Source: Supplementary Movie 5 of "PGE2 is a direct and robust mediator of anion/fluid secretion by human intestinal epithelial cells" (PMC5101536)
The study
The authors grow human intestinal epithelial cells from patient biopsies as 3D organoids in Matrigel, under conditions that keep them undifferentiated, as a model of crypt cells. They add candidate endogenous mediators of anion/fluid secretion and use organoid size, measured as cross-section area, as the readout of fluid transport.

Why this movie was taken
It is one of a set in which six mediators (PGE2, VIP, acetylcholine, histamine, serotonin, bradykinin) are each tested on jejunal organoids. Here acetylcholine (10^-3 M), which acts through Gq-coupled receptors, is added to a jejunal organoid 3 days after passage. Single panel, phase contrast, no fluorescent marker. The printed clock runs from 0 hr 00 min to 1 hr 00 min. The methods give one image per minute, but the file has 184 frames, so the time step per video frame is unsure. Scale bar 100 µm. The donor is not stated for this movie.

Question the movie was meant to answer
Does the size or shape of the organoid change over the hour with acetylcholine, and if so where, when and by how much?

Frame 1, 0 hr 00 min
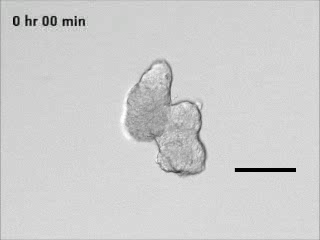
The organoid is a closed epithelium of human jejunal crypt-like cells, kept undifferentiated in Matrigel. In organoids of this kind the apical membranes usually face an enclosed lumen and the basal membranes face the gel, so added acetylcholine meets the basolateral receptors first. From other work, Gq-coupled muscarinic receptors raise cytosolic Ca2+ through phospholipase C and IP3. Ca2+ opens basolateral K+ channels, which hyperpolarise the cell and drive Cl- out through apical channels, chiefly CFTR. Cl- enters basolaterally through NKCC1, and Na+ and water follow the secreted Cl-. Fluid trapped in the lumen should stretch the wall and enlarge the cross-section, but Ca2+-driven secretion is often brief, and Ca2+ could also shrink cells through K+ and Cl- loss or tense their actomyosin.

At time zero the organoid is compact and little inflated, about 190 µm long. A tapered lobe joins a two-bulged lobe at deep clefts, and the granular tissue shows no obvious clear cavity, so any lumen is probably narrow or hidden by overlying cells. The clefts suggest low internal pressure, since a strongly filled cyst would round up. Most of the outline is smooth and continuous, consistent with an intact epithelium. Secretion itself cannot be judged from one frame.

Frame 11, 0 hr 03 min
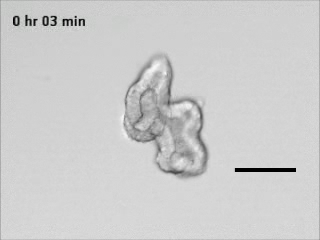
The organoid proves to be a hollow, branched epithelium, and the tapered lobe has probably begun to fill. A faint, narrow inner compartment, probably lumen, appears in that lobe at 2 min and by 3 min widens from roughly 16 to 26 µm with a sharp border. Its wall is roughly 20-25 µm thick, about right for one layer of columnar cells. A darker, smoother central region opens in the two-bulged lobe too. Meanwhile the tapered lobe's free side advances step by step by about 4-6 µm.

The surface texture fades from 1 min and the tip blurs, so a shift of focus from overlying cells to a deeper plane contributes and makes the exact onset and amount uncertain. Still, lumen and free edge moving apart together fit early fluid entry, and acetylcholine could drive Ca2+-dependent secretion this fast. The deep clefts persist, so pressure is probably still low, and cell shrinkage might also help widen the cavity. The lumen's earlier invisibility may partly have been focus, so its starting width is unknown.

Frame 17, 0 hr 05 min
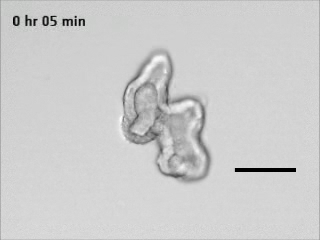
The organoid is now filling: its enclosed lumen enlarges and pushes the epithelium outward, as expected if acetylcholine has started fluid secretion. In the tapered lobe the sharply bounded lumen widens from about 26 to 36 µm and lengthens from roughly 70 to 85 µm, in successive steps at 4 and 5 min, while the wall beside it thins from about 22 to 18 µm. The two-bulged lobe's smooth central region also broadens. The whole organoid grows about 6-7% in both length and width, so its cross-section probably gains around a tenth, with some uncertainty from edge blur.

Because the lumen, its sharp border and the outer wall change together, focus alone is now a weaker explanation than at 3 min. Cell shrinkage could help thin the wall, but alone would not expand the outline. Probably Ca2+-driven Cl- secretion draws in Na+ and water, stretching the cells. The persisting clefts suggest pressure is still modest.

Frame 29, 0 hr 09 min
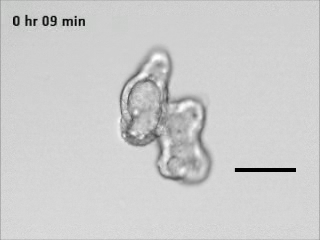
Fluid keeps collecting, fastest in the tapered lobe. Its lumen widens from about 36 to 55 µm and lengthens from about 86 to 97 µm, with the widening somewhat faster after 7 min. The kinked cavity rounds toward an oval, as expected when internal pressure rises in a closed, intact epithelium. The outer side wall thins from about 19 to 11 µm, so the columnar cells are probably being stretched flatter as the lumen presses on them.

The lobe's outer width grows only about 6%, so cross-section area understates how much the lumen gains. Loss of K+ and Cl- may also be shrinking the cells and thinning the wall, and a small change of focal plane may contribute.

The two-bulged lobe probably fills too, but less. Its smooth interior just below the waist broadens from about 34 to 42 µm, the wall beside it thins from about 20 to 14 µm, and its far end extends by about 5 µm, mostly before 7 min. Growing blur along that end makes the amount uncertain, and the lobe keeps its waist, so it may be stiffer or secrete less. Bright granules appearing along the tapered lobe's lower wall could be disturbed cells or shed material, but the outline stays closed.

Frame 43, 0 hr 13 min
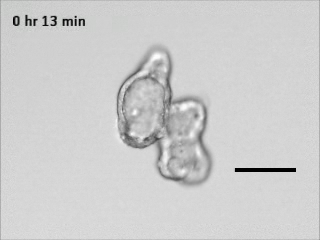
The tapered lobe is still secreting into its closed lumen about ten minutes after the first clear swelling, so its response is not just a momentary Ca2+ burst. Between 9 and 13 min its lumen widens fairly steadily from about 55 to 70 µm but barely lengthens, and the inward fold near its lower end smooths away, leaving a fuller oval.

The outer side wall thins from roughly 12 to 9 µm. Stretching around the larger cavity could account for most of this, so cell shrinkage need not be invoked, though it is not excluded. With less wall left to thin, expansion now reaches the outline: the lobe widens about 14%, and cross-section area tracks filling better than before.

The narrow tip and the two-bulged lobe scarcely enlarge. A band across that lobe's waist becomes clearer, perhaps an epithelial fold or partition, which fits poorly connected lumens but does not prove them. The outline stays closed, with no visible leak.

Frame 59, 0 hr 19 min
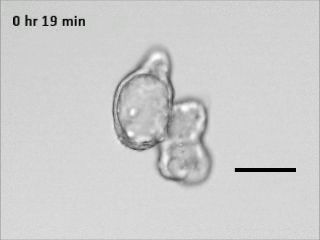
The tapered lobe's epithelium keeps secreting, and its closed lumen grows steadily from about 70 to 85 µm wide and about 100 to 112 µm long. The widening per minute is slower than between 9 and 13 min, but a larger cavity needs more fluid for each added micron. If the lumen is about as deep as it is wide, its volume is rising at roughly the same rate as before, so secretion is probably not fading yet.

The lobe's outer width grows about 14%. The side wall thins only slightly, to about 7 µm, as expected for a fixed amount of tissue stretched around a larger cavity. The lower end thins too but stays thicker and granular, perhaps because its cells are more crowded or seen obliquely.

The tip and two-bulged lobe still barely change, even as the swelling lobe bulges against its neighbour. Continuous filling with a closed outline suggests the junctions remain tight.

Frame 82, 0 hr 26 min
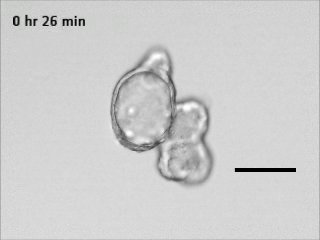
The tapered lobe's epithelium is still secreting, but fluid now seems to collect more slowly. Between 19 and 26 min its lumen widens from about 85 to 94 µm and lengthens from about 112 to 120 µm, without a clear jump. If depth matches width, lumen volume rises by roughly 30%, at perhaps two-thirds of the earlier rate per minute, so geometry alone no longer explains the slower widening. The gap is not far above measurement error. Fading Ca2+ signalling, a smaller driving force for Cl-, back-pressure from the stretched wall and gel, or some leak could each contribute.

The lobe's outer width grows about 7%, while its side wall stays near 6-7 µm. The lumen also presses into the base of the tip, whose own outline hardly changes. The two-bulged lobe keeps its waist and shifts outward only about 2 µm, more likely pushed by its neighbour than filling. The wall remains closed, with no collapse.

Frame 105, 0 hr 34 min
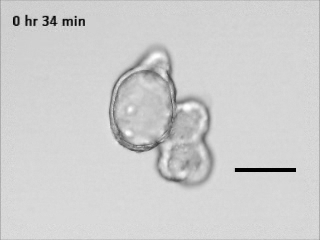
The tapered lobe's net filling has slowed sharply, which strengthens the tentative slowdown noted at 26 min. Over 8 min its lumen widens only about 3 µm, to roughly 97 µm, and lengthens by about 2 µm. If depth matches width, volume rises about 8%, near a third of the previous rate per minute, though errors of a micron or so matter at this scale. The outer width grows about 3%, mostly on the free side.

Secretion may be fading as Ca2+ signalling declines or receptors desensitise, or the stretched wall and gel may be pushing fluid back through junctions. The outline cannot separate these, because it reports secretion minus loss. The lumen does not shrink, so fluid loss does not yet exceed secretion. The thick, granular lower wall thins slightly, probably as its cells also stretch.

The tip and two-bulged lobe keep their shape, and the latter moves outward by at most about 2 µm, so the remaining net filling is confined to the tapered lobe.

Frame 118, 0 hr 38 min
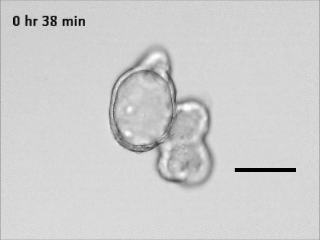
The tapered lobe has reached a plateau, or close to it: over these 4 min the epithelium holds its lumen at about 97 µm wide and 122 µm long, with no change above roughly a micron. Even the slow filling seen up to 34 min would have added only about 1 µm of width, so a small continuing gain cannot be ruled out.

The lumen is not emptying either, so fluid entry and loss are probably nearly balanced. That could be weak secretion matched by a small leak or reabsorption, or secretion that has largely stopped behind a tight epithelium. Size alone cannot tell these apart. The side wall stays thin, with no visible recoil or rupture, so the stretched cells and their junctions are still holding the fluid.

The tip and two-bulged lobe also keep their shape, including the waist, so there is no sign of a delayed response there.

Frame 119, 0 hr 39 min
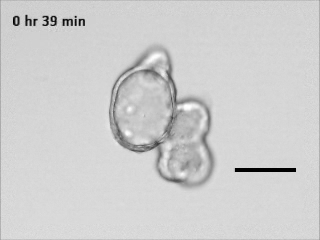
The tapered lobe's epithelium is still holding its fluid, with no visible change over this minute. The lumen stays at about 97 by 122 µm, the side wall stays thin, and the tip and two-bulged lobe keep their outlines, including the waist.

This fits the plateau but adds little to it, because the slow filling seen before 34 min would widen the lumen by only about 0.4 µm in a minute, too little to detect here. The minute does exclude a sudden loss of fluid: a tear in the stretched wall or a wide opening of its junctions would probably have let the lumen sag and the wall thicken. Whether the cells are still secreting against a small leak or have largely stopped remains open.

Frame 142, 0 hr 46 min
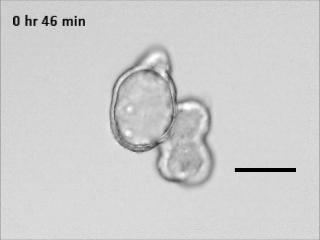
The tapered lobe's epithelium still holds almost all its fluid, but the plateau may be starting to tip toward slight net loss. The wall on the free side, away from the two-bulged lobe, gradually flattens from a smooth curve as its luminal face moves inward by about 1-2 µm. That wall thickens by about 1 µm at mid-height, and the lumen loses a little of its roundness. Lumen length stays near 122 µm.

The wall probably relaxes as secretion fades and fluid slowly leaves by leak or reabsorption, letting the stretched cells recoil. Actomyosin tension in that stretch of wall could also flatten it without any fluid loss. The change is close to measurement error, and part of the outer edge's inward movement is a sub-micron drift of the whole organoid. There is no rupture or sudden collapse, so any loss is slow and the junctions are largely holding.

The tip and two-bulged lobe keep their outlines, but inside the latter the band across the waist starts to fade after about 42 min and the rounded body in the far bulge grows indistinct. A fold flattening between its two cavities or a drift of focus could explain this; it is not clear filling.

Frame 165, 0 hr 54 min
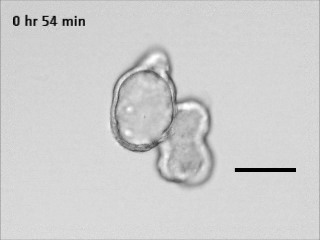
The tapered lobe's epithelium now seems to be losing a little more fluid than it secretes, which strengthens the tentative reversal noted at 46 min. Between 46 and 54 min its lumen narrows gradually from about 97 to 94 µm and shortens by perhaps 2 µm. The free side wall thickens inward by about 1-2 µm, most clearly toward the lower end, while near the tip its flattening deepens into a faint inward bend.

Probably secretion has faded, and slow leak or reabsorption lets pressure fall, so the stretched cells shorten along the wall and regain height. The outline retreats by only about 1 µm, mainly on the upper free side, so cells regaining volume after earlier K+ and Cl- loss could also thicken the wall. Active contraction remains possible. Slight focal drift could contribute, but the narrowing is gradual across many images.

If depth matches width, the lumen has lost less than a tenth of its volume, and the wall stays closed, arguing against rupture. The tip and the two-bulged lobe's outline do not visibly change, but the band across that lobe's waist fades further and its interior looks more continuous. Its two cavities may be opening into each other, or the fold may be leaving focus; the outline shows no extra volume.

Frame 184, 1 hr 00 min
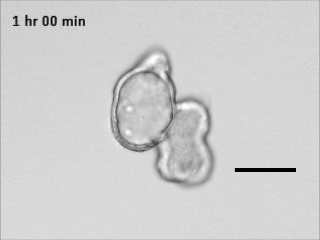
The tapered lobe's epithelium keeps losing slightly more fluid than it secretes, and the loss shows no sign of levelling off; it may be a little faster than before. In these 6 min the lumen narrows by a further 2-3 µm, to about 91 µm, and its tip-ward end retreats by roughly 1-2 µm. The inward bend in the free side wall deepens a little, and the wall next to the two-bulged lobe thickens into the lumen, as expected if stretched cells regain height when pressure drops. Each step is small, but the trend since about 43 min runs one way, so it is beyond measurement scatter. Cell volume recovery or contraction could still contribute. The outline barely moves and stays closed, so slow leak or reabsorption fits better than rupture.

By one hour most of the gained fluid remains: if depth matches width, the lumen is down about 15% from its plateau volume. Secretion therefore probably ran for about half an hour and then faded, leaving a nearly tight epithelium around the fluid. The two-bulged lobe, which opened only modestly in the first ten minutes, keeps its waist, while the band inside it has faded to about half its earlier contrast, from a flattening fold or a focus change. Without an untreated organoid here, the timing links the swelling to acetylcholine but cannot prove it.

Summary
This jejunal organoid is a closed epithelium that can trap fluid in its lumen. From other work, acetylcholine acting through Gq raises Ca2+, which opens K+ channels and drives Cl- out across the apical membrane, with Na+ and water following. Ion movements are not visible here, only the resulting volume. A focus shift in the first minutes blurs the onset, but the tapered lobe's lumen was already widening between 2 and 3 min. Its lumen grew from about 36 by 85 µm at 5 min to 94 by 120 µm at 26 min. The wall thinned from about 18 to 6-7 µm as its cells stretched. The two-bulged lobe's interior opened modestly until about 10 min and then nearly stopped. Filling of the tapered lobe slowed after about 19-26 min and nearly stopped at 97 by 122 µm by 34-39 min. From about 43-46 min the lumen narrowed steadily, to about 91 µm at 1 hr, and the wall thickened, probably because secretion had faded and fluid leaked or was reabsorbed. The outline stayed closed and most of the fluid remained.

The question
Yes, the organoid changes size and shape, mainly in the tapered lobe, which goes from folded to a rounded oval. Total cross-section rises by roughly 50-60% from 0 to 39 min, though early focus change adds uncertainty. The swelling lobe's outer width rises from about 73 to 107 µm. Swelling probably starts by 3 min, is clear from 5 min, steady to 19-26 min, level at 34-39 min and slightly reversed by 60 min; the reversal is clearer in the lumen than in the outline. The two-bulged lobe enlarges less, mostly before 10 min, when focus also changed. The 5, 9, 26, 39 and 60 min frames show this. The movie answers size and shape clearly, but causation by acetylcholine only partly: it shows one organoid, without an untreated control. In the paper's companion movies, single organoids given serotonin or bradykinin gain only about 10% in outline under the same imaging, much of it during early focus change, so handling and focus alone are unlikely to explain this swelling.

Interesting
The lobes responded unequally (confident). The tapered lobe filled for half an hour, while the two-bulged lobe opened only briefly and slightly. They may have separate lumens, or differ in receptors, channels or stiffness. A band across the two-bulged lobe's waist appeared by 13 min and faded after 42 min, which could be a fold between cavities or a focus effect. A luminal dye injected into one lobe, with Ca2+ imaging of both, would separate these.

Lumen volume rose about tenfold between 5 and 39 min, if depth matched width, while cross-section grew far less. Wall thinning therefore hid much of the secretion, and area may underestimate it (fairly sure of the direction, less of the amount). Confocal 3D imaging with a membrane dye would measure lumen and cell volumes separately.

Filling stopped, then the lumen shrank slowly, by roughly 15% in volume if depth matched width, with an inward bend in the free wall (the trend is fairly sure, its cause is not). In the companion movie with PGE2, which usually signals through cAMP, the organoid is still swelling at 1 hr, at about 2.3 times its starting cross-section. Carbachol likewise gives a strong but transient current in undifferentiated human colonic organoid monolayers, where cAMP stimulation gives a stable one (PMC10531629). A fading Ca2+ signal therefore fits, but acetylcholine breakdown, back-pressure, leak or contraction could also contribute. Adding fresh acetylcholine or forskolin at the plateau would test whether secretion can restart; luminal dextran would test leak, and myosin inhibition would test contraction.

